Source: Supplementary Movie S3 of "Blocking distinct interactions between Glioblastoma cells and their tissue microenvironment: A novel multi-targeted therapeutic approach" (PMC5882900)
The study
The authors grow cells from glioblastoma patients in two forms, free-floating clusters of tumour-initiating cells and adherent differentiated cells ("Dif"). They test two drugs: disulfiram (DIS), used to interfere with cell-substrate adhesion, and carbenoxolone (CBX), used as a gap junction inhibitor, alone or together.

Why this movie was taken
It is one of four time-lapse films of G40-Dif cells, adherent human glioblastoma cells from one patient: untreated, DIS, CBX, and both drugs. This one is CBX alone. The dose is not given with the movie; the paper generally uses 160 µM CBX on these cells. Single greyscale transmitted-light view (it looks like phase contrast), with no fluorescent marker, so grey levels do not report any molecule. One image every 10 min for 48 h (288 frames), counted from treatment. No clock or scale bar is seen in the frames supplied.

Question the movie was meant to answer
What do the shape, spreading and attachment of these cells look like over 48 h in CBX?

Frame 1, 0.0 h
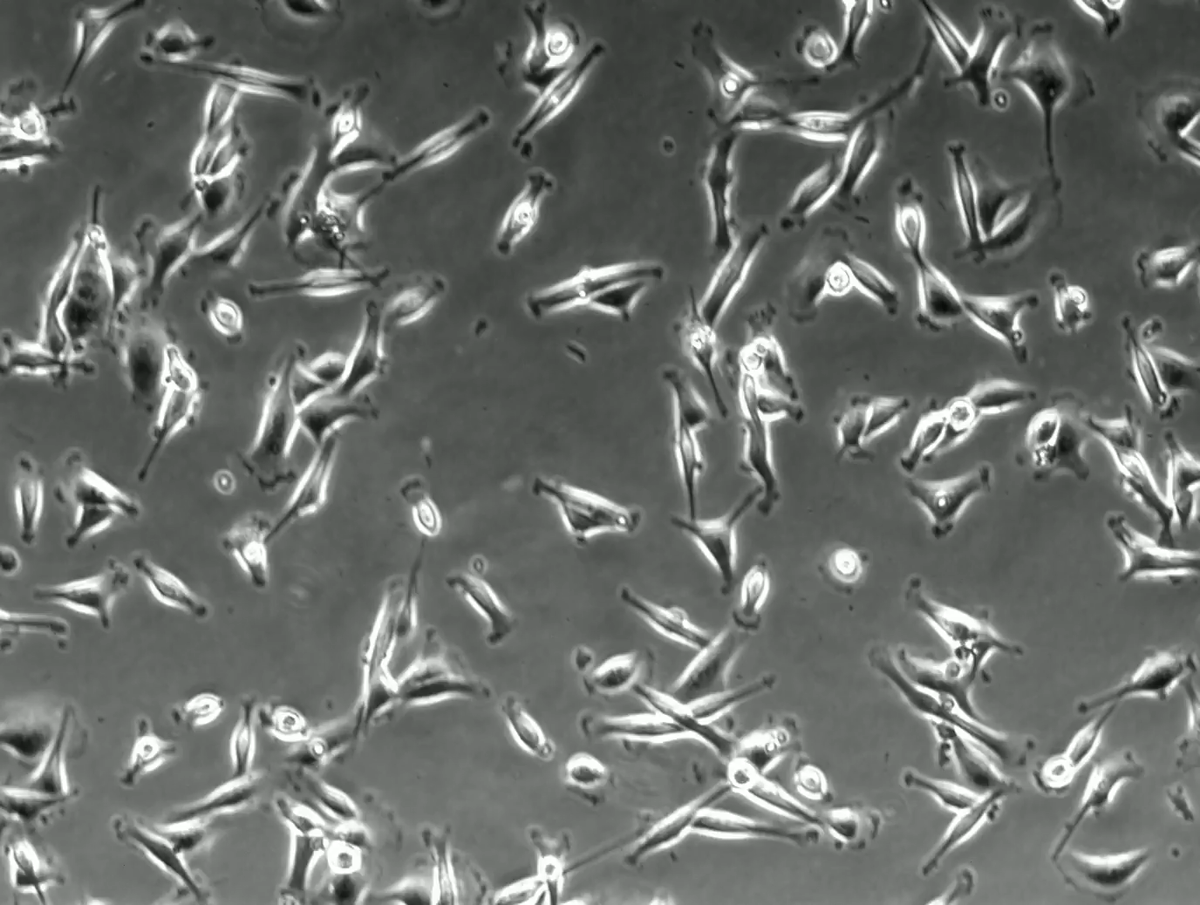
These are adherent human glioblastoma cells, differentiated from a patient's tumour-initiating cells. Such cells normally hold their shape by balancing integrin adhesions to the substrate against actomyosin tension, and crawl by extending a thin actin-driven edge at one end while releasing the other. Where neighbours touch, gliomas often couple through connexin channels, notably Cx43, which pass ions and small metabolites. Carbenoxolone closes these channels, though it also blocks pannexins and other targets, so any later change in shape need not come from lost coupling alone. The film tests whether spreading and attachment survive the drug; neither junctions nor coupling can be seen without a label.

At the start of treatment, most cells are attached and polarised. They are spindle-shaped or triangular, with thin, flared ends that are probably adhesive lamellae, and some trail long, narrow processes. Their bright phase halos suggest fairly thick bodies under tension, with only a few cells spread broad and flat. The culture is subconfluent: many cells touch end to end or overlap in chains and small groups, where coupling is possible, while others sit alone on open substrate. A minority are round and highly refractile, so they are dividing, loosely attached or dying; one frame cannot separate these.

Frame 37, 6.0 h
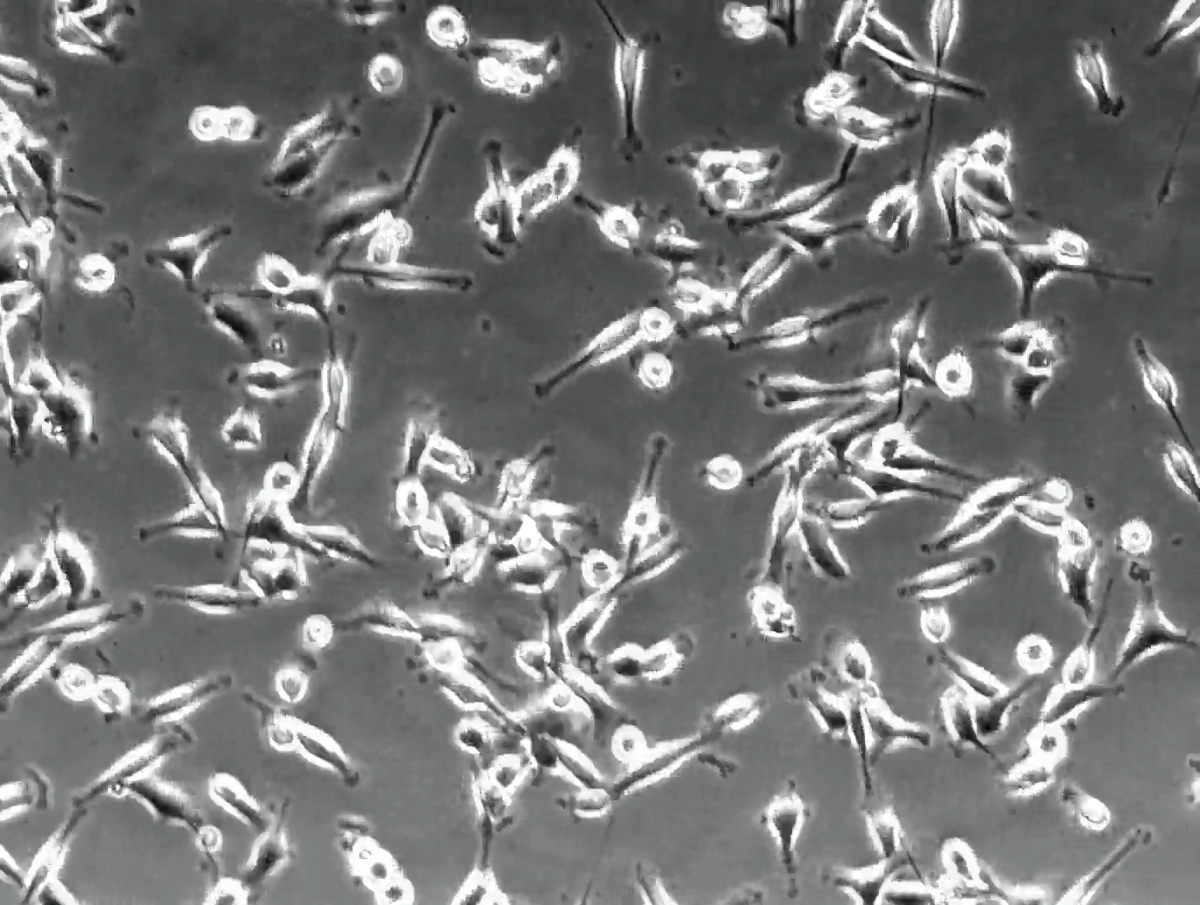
Six hours into carbenoxolone, the cells are still attached and crawling. Neighbours have so thoroughly changed partners that few groups from the start can be recognised, so migration is clearly active. Most cells remain spindles or triangles gripping the substrate at flared tips. Some trail long, thin tails, as expected when the front advances before rear adhesions let go. Adhesion turnover and actomyosin traction therefore survive the early exposure.

Rounded cells come and go rather than building up. Smooth, highly refractile spheres are numerous in this frame, several in tight pairs, but their number swings about twofold within the interval and averages much the same in hours 0 to 3 as in hours 3 to 6. The pairs suggest cells finishing division, since mitotic cells shed most adhesions and stiffen their cortex; single spheres could instead be weakening adhesion or early drug stress. The untreated film carries a similar number of spheres over these hours, so nothing here points to the drug.

The attached cells do look thicker. The strongly refractile share of the cell area rises from about 23% to 32%, and broad, flat cells are now scarce, hinting at some loss of spreading; a focus change after the start could also strengthen the halos.

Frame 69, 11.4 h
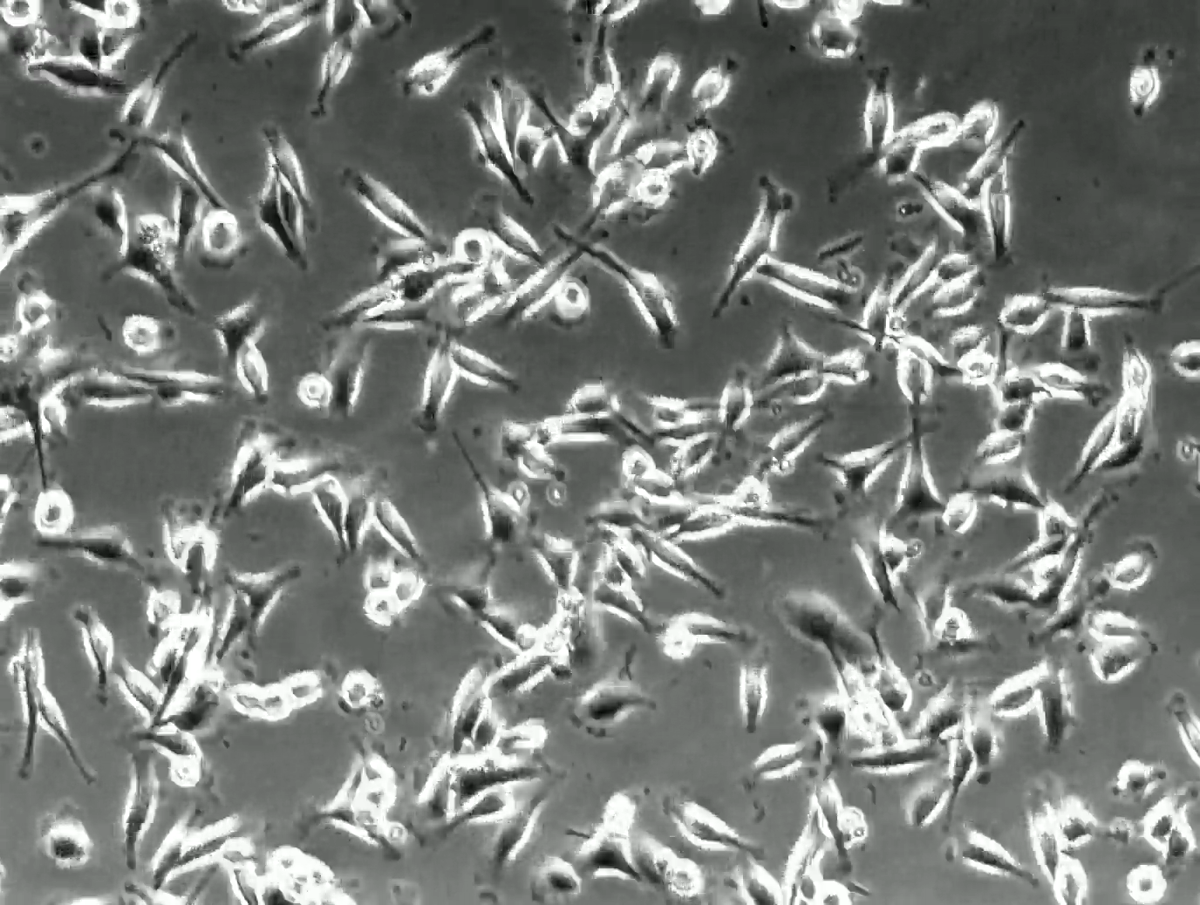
The cells keep crawling, and the population has become denser without losing its grip. Spindles and triangles with flared, gripping tips still dominate, and chains and even a ring of cells around open substrate form and break up within about an hour. Adhesions are therefore still turning over quickly, and contacts between neighbours are brief, whether or not their channels are closed.

Rounding is still not accumulating. Smooth spheres and tight pairs are present throughout but are no more common now than at six hours, although the cells now cover more of the substrate, and they appear in different places each time. Together with the crowding, this favours cells that round up, divide and respread over a progressive loss of adhesion, although I cannot follow single cells far enough to prove it. Several triangular cells also weaken the hint of lost spreading.

A few cells look granular, and small refractile spheres lie between neighbours. These are probably shed blebs or remnants of occasional death, not widespread toxicity.

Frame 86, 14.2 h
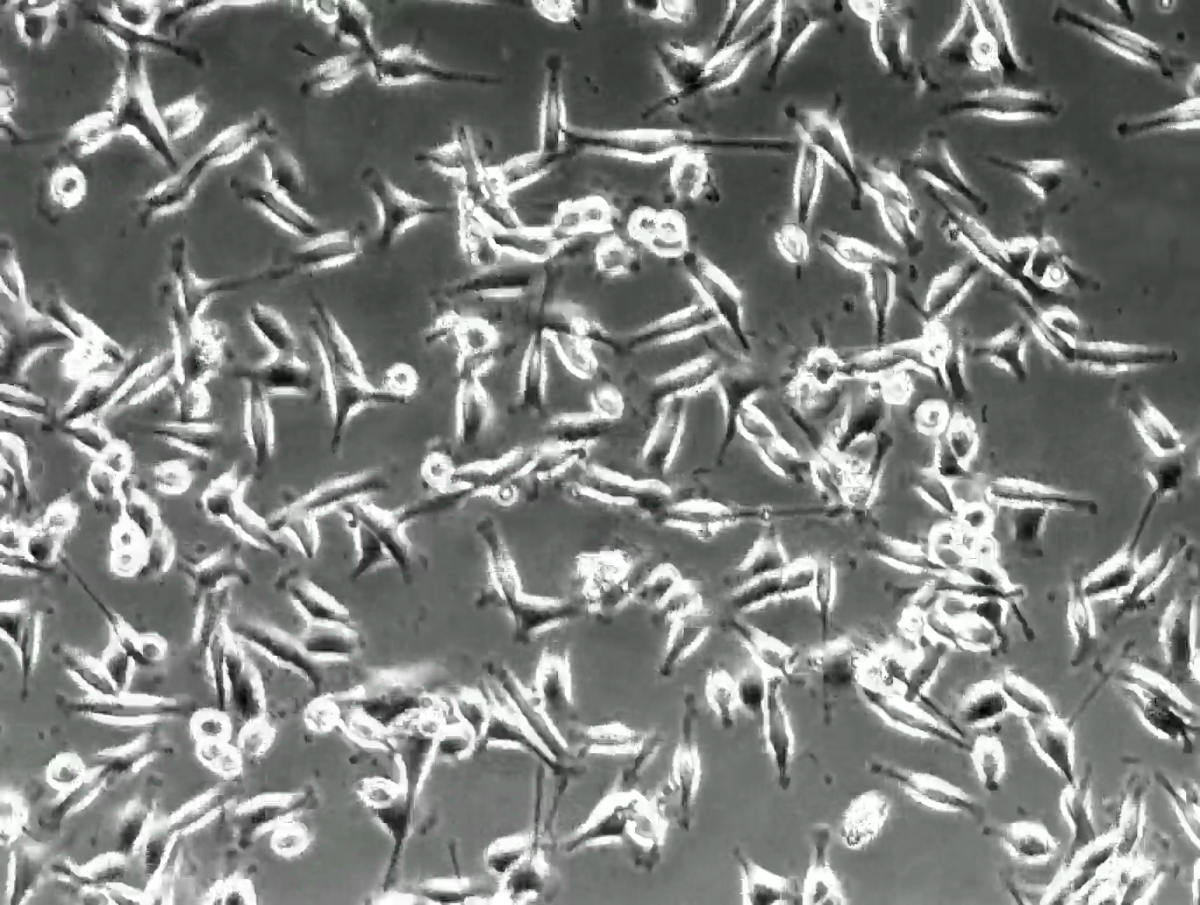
Carbenoxolone has still not stopped these cells from gripping, crawling or probably dividing at 14 hours. Spindles and triangles regroup repeatedly with little net change in crowding, but their pace is uneven. One triangular cell kept its corners anchored for most of an hour while its neighbours rearranged, so stable adhesions coexist with the rapid turnover I stressed earlier.

Near the top, a spindle is now joined to a neighbour by a straight, thin process longer than its body, where cells formed a chain half an hour before. It is probably an adhesive tail or tether drawn out as they separated. Gliomas elsewhere build connexin-coupled tumour microtubes, but this view cannot identify one.

A two-lobed refractile pair now lies close to where a single sphere sat half an hour earlier. If they are the same cell, this is late cytokinesis, supporting mitotic rounding. Granular, refractile clumps persist among healthy spindles; they could be piled-up or dying cells, without general detachment.

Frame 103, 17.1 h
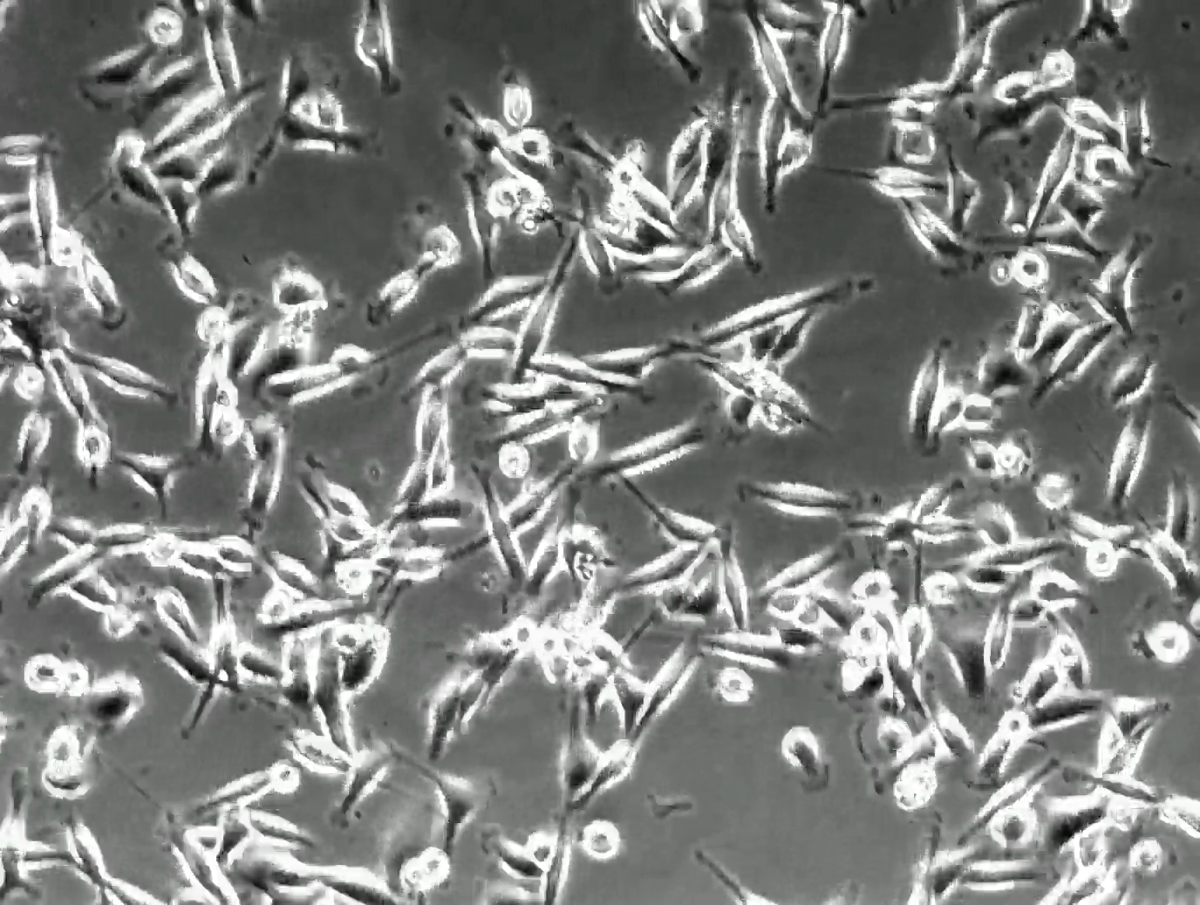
The cells are redistributing rather than detaching: under carbenoxolone they gather into bands and loose clusters, leaving larger stretches of bare substrate, notably in the lower centre, with no obvious loss of cells. Clustering is reversible. A group in the upper centre packed tightly within half an hour, held for about as long again, then loosened into spindles. Cell-cell adhesion, perhaps through cadherins, and mutual traction probably draw neighbours together, so contact does not seem to need open gap junctions, although block of coupling is not shown here.

The long process noted earlier was gone within half an hour, which favours a retracting tail or tether over a stable tumour microtube.

Right of centre, a granular, refractile clump persists for at least the last hour and a half while elongated cells collect around it, their tips pointing outward. Dying cells caught among living, gripping neighbours would fit, as would cells piling up. Rounded cells remain a scattered minority, so adhesion is not failing generally.

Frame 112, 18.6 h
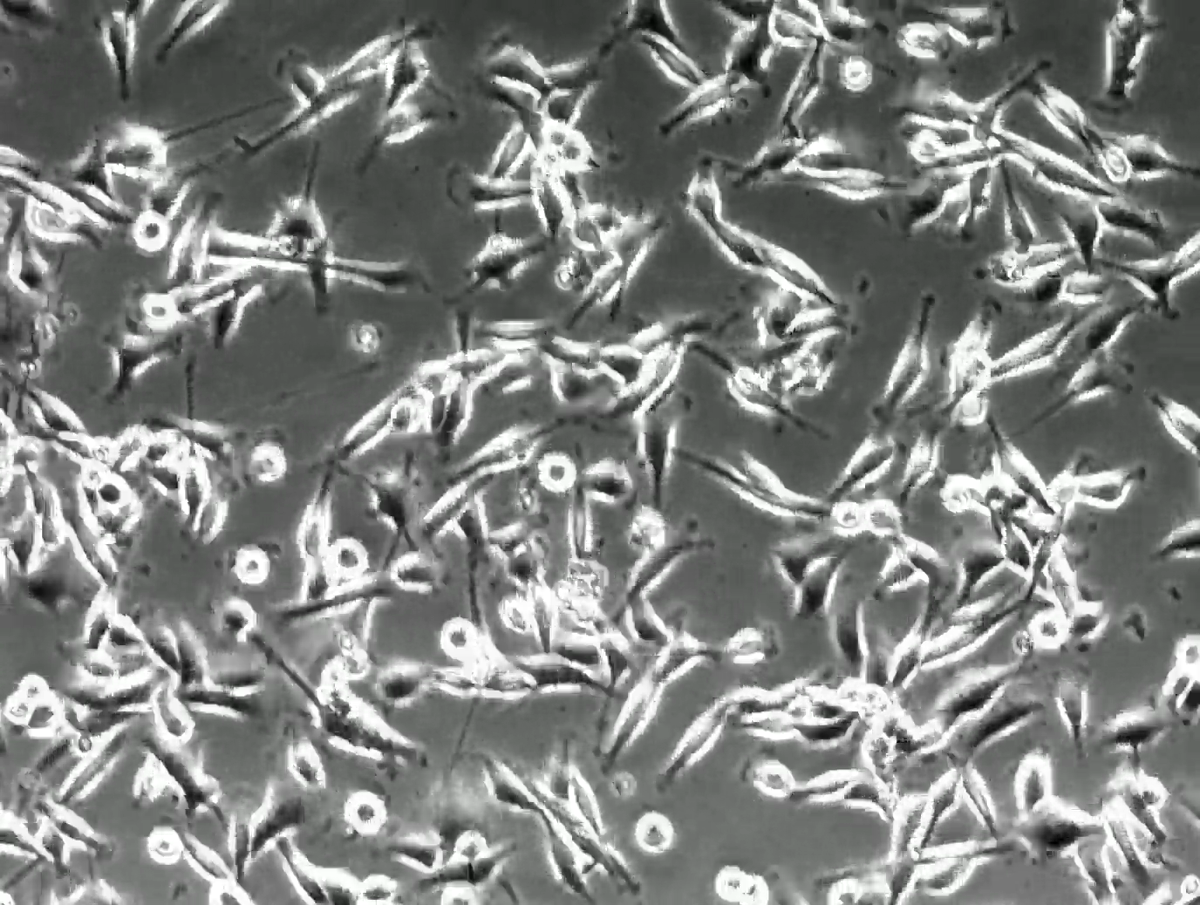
The cells are still gripping and migrating, and one in the left half now shows how its rear detaches. This spindle advanced leftward while its rear stayed attached far behind, so the tail stretched over about half an hour, thinned, and was only a faint line by 18.4 hours. Its body probably kept pulling through actomyosin while rear adhesions resisted. The residue is probably a retraction fibre or membrane left on the substrate. This supports reading the earlier long process as a tail, not a stable microtube, and shows strong rear adhesion under carbenoxolone.

The bare stretch in the lower centre has narrowed as spindles and rounded cells occupied its margins, so clustering opens gaps only temporarily.

Granular clumps right of centre and at the centre have kept nearly the same places while surrounding spindles rearranged. Such immobility favours dying cells or remnants over piled-up migrating cells. Living neighbours may be engulfing them, but uptake is not visible. Smooth spheres remain a scattered minority, with no sign of general detachment.

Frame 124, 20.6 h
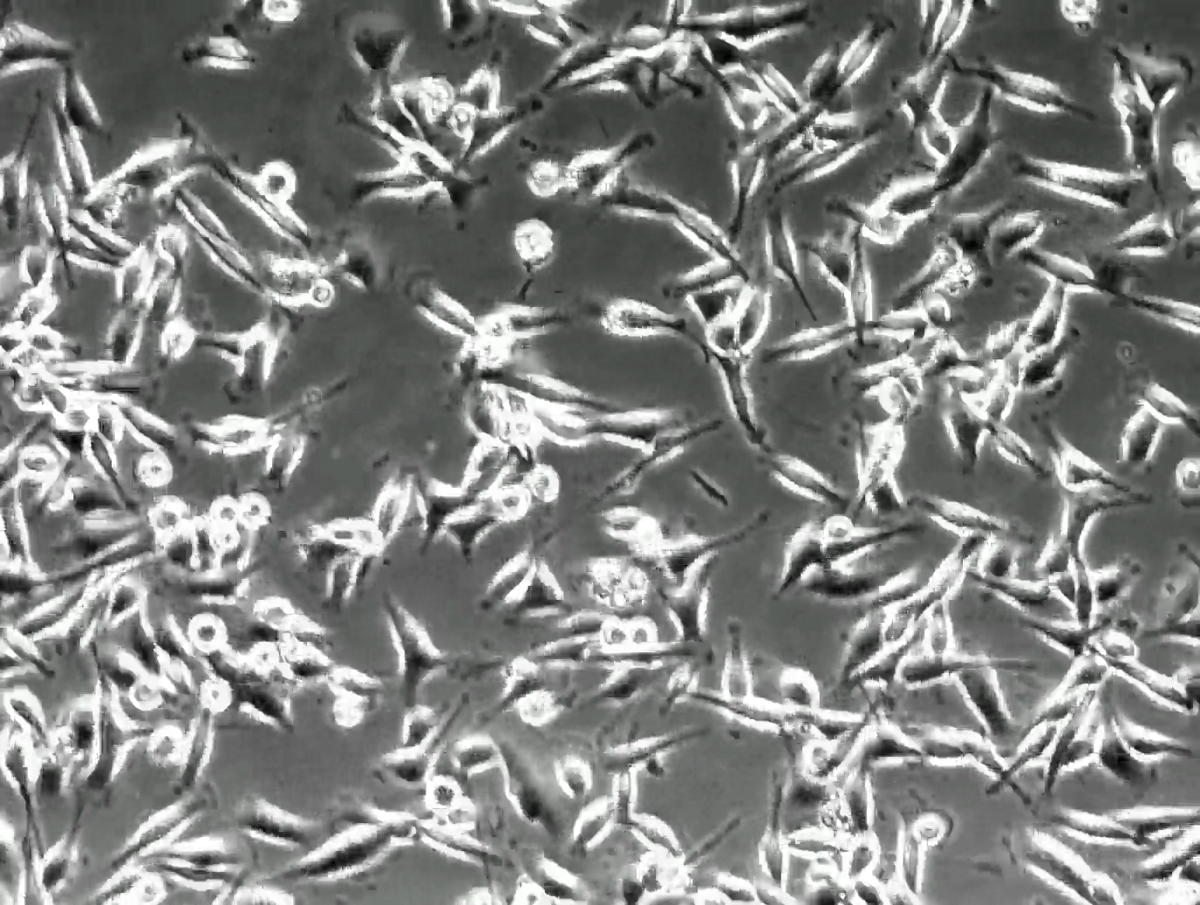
Under carbenoxolone the cells keep gripping and crawling, and division now has firmer support. Just below the central granular clump, a single smooth sphere at 20.2 h is replaced at nearly the same spot by a tight pair twenty minutes later, as expected of cytokinesis. In the left half, rounded cells have gathered into a close knot of about five among attached spindles. Neighbouring divisions could produce this, but so could local loss of adhesion, and the rounding is not field-wide.

Left of centre, a large granular cell stays put for much of the interval, its tail first held outstretched, then shortening and no longer distinct by 20.6 h. Its rear adhesions probably outlasted its traction; the refractile material on it may be debris or a dying neighbour.

One isolated sphere in the upper centre looks lumpy, with a thin strand beneath. This could be blebbing or early death. Meanwhile bare substrate has opened left of the upper centre as spindles regrouped, so redistribution continues without general detachment.

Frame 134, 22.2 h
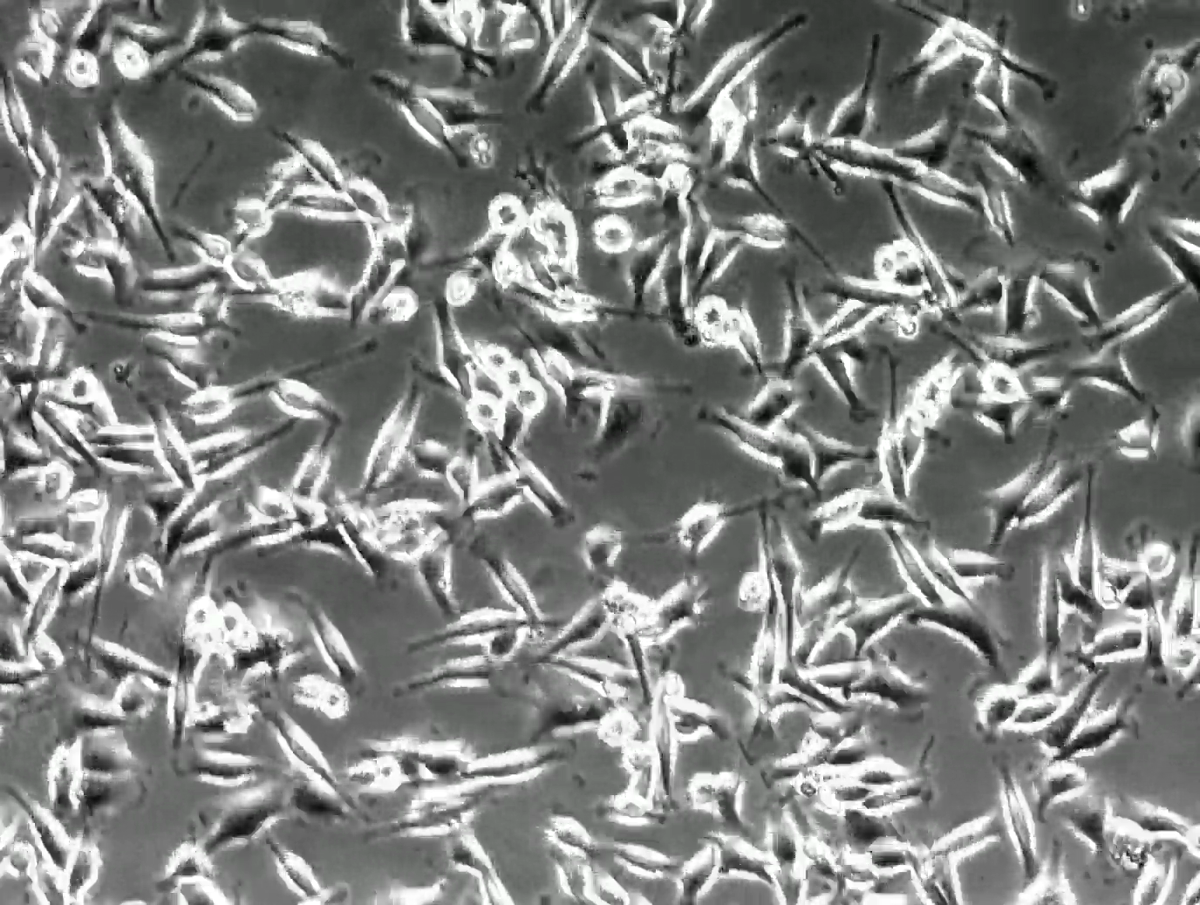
Adhesion is still being renewed under carbenoxolone. The knot of rounded cells in the left half is gone within about twenty minutes, replaced mainly by attached spindles. That favours division and respreading over local detachment, though some cells may simply have moved away. The lumpy sphere in the upper centre becomes two-lobed by 21.1 h. This weakens my suggestion of early death and suggests cytokinesis, unless a second rounded cell joined it. New spheres, about four by 22.2 h, gather farther down; their origin is unclear.

Left of centre, one cell keeps a straight process throughout. Its dark, slightly swollen tip first advances over bare substrate by about one rounded-cell diameter, then from about 21.6 h holds nearly the same spot while the cells at its base rearrange. The process therefore probably extended actively and then anchored, rather than only being left behind as a tail. It outlasts the earlier processes, so lifetimes vary, but it ends on bare substrate, unlike a tube joining two cells.

Nearby, spindles bend into an arch and then almost close a ring, showing that contacts still form readily. The central granular clump barely moves, consistent with dying cells or debris.

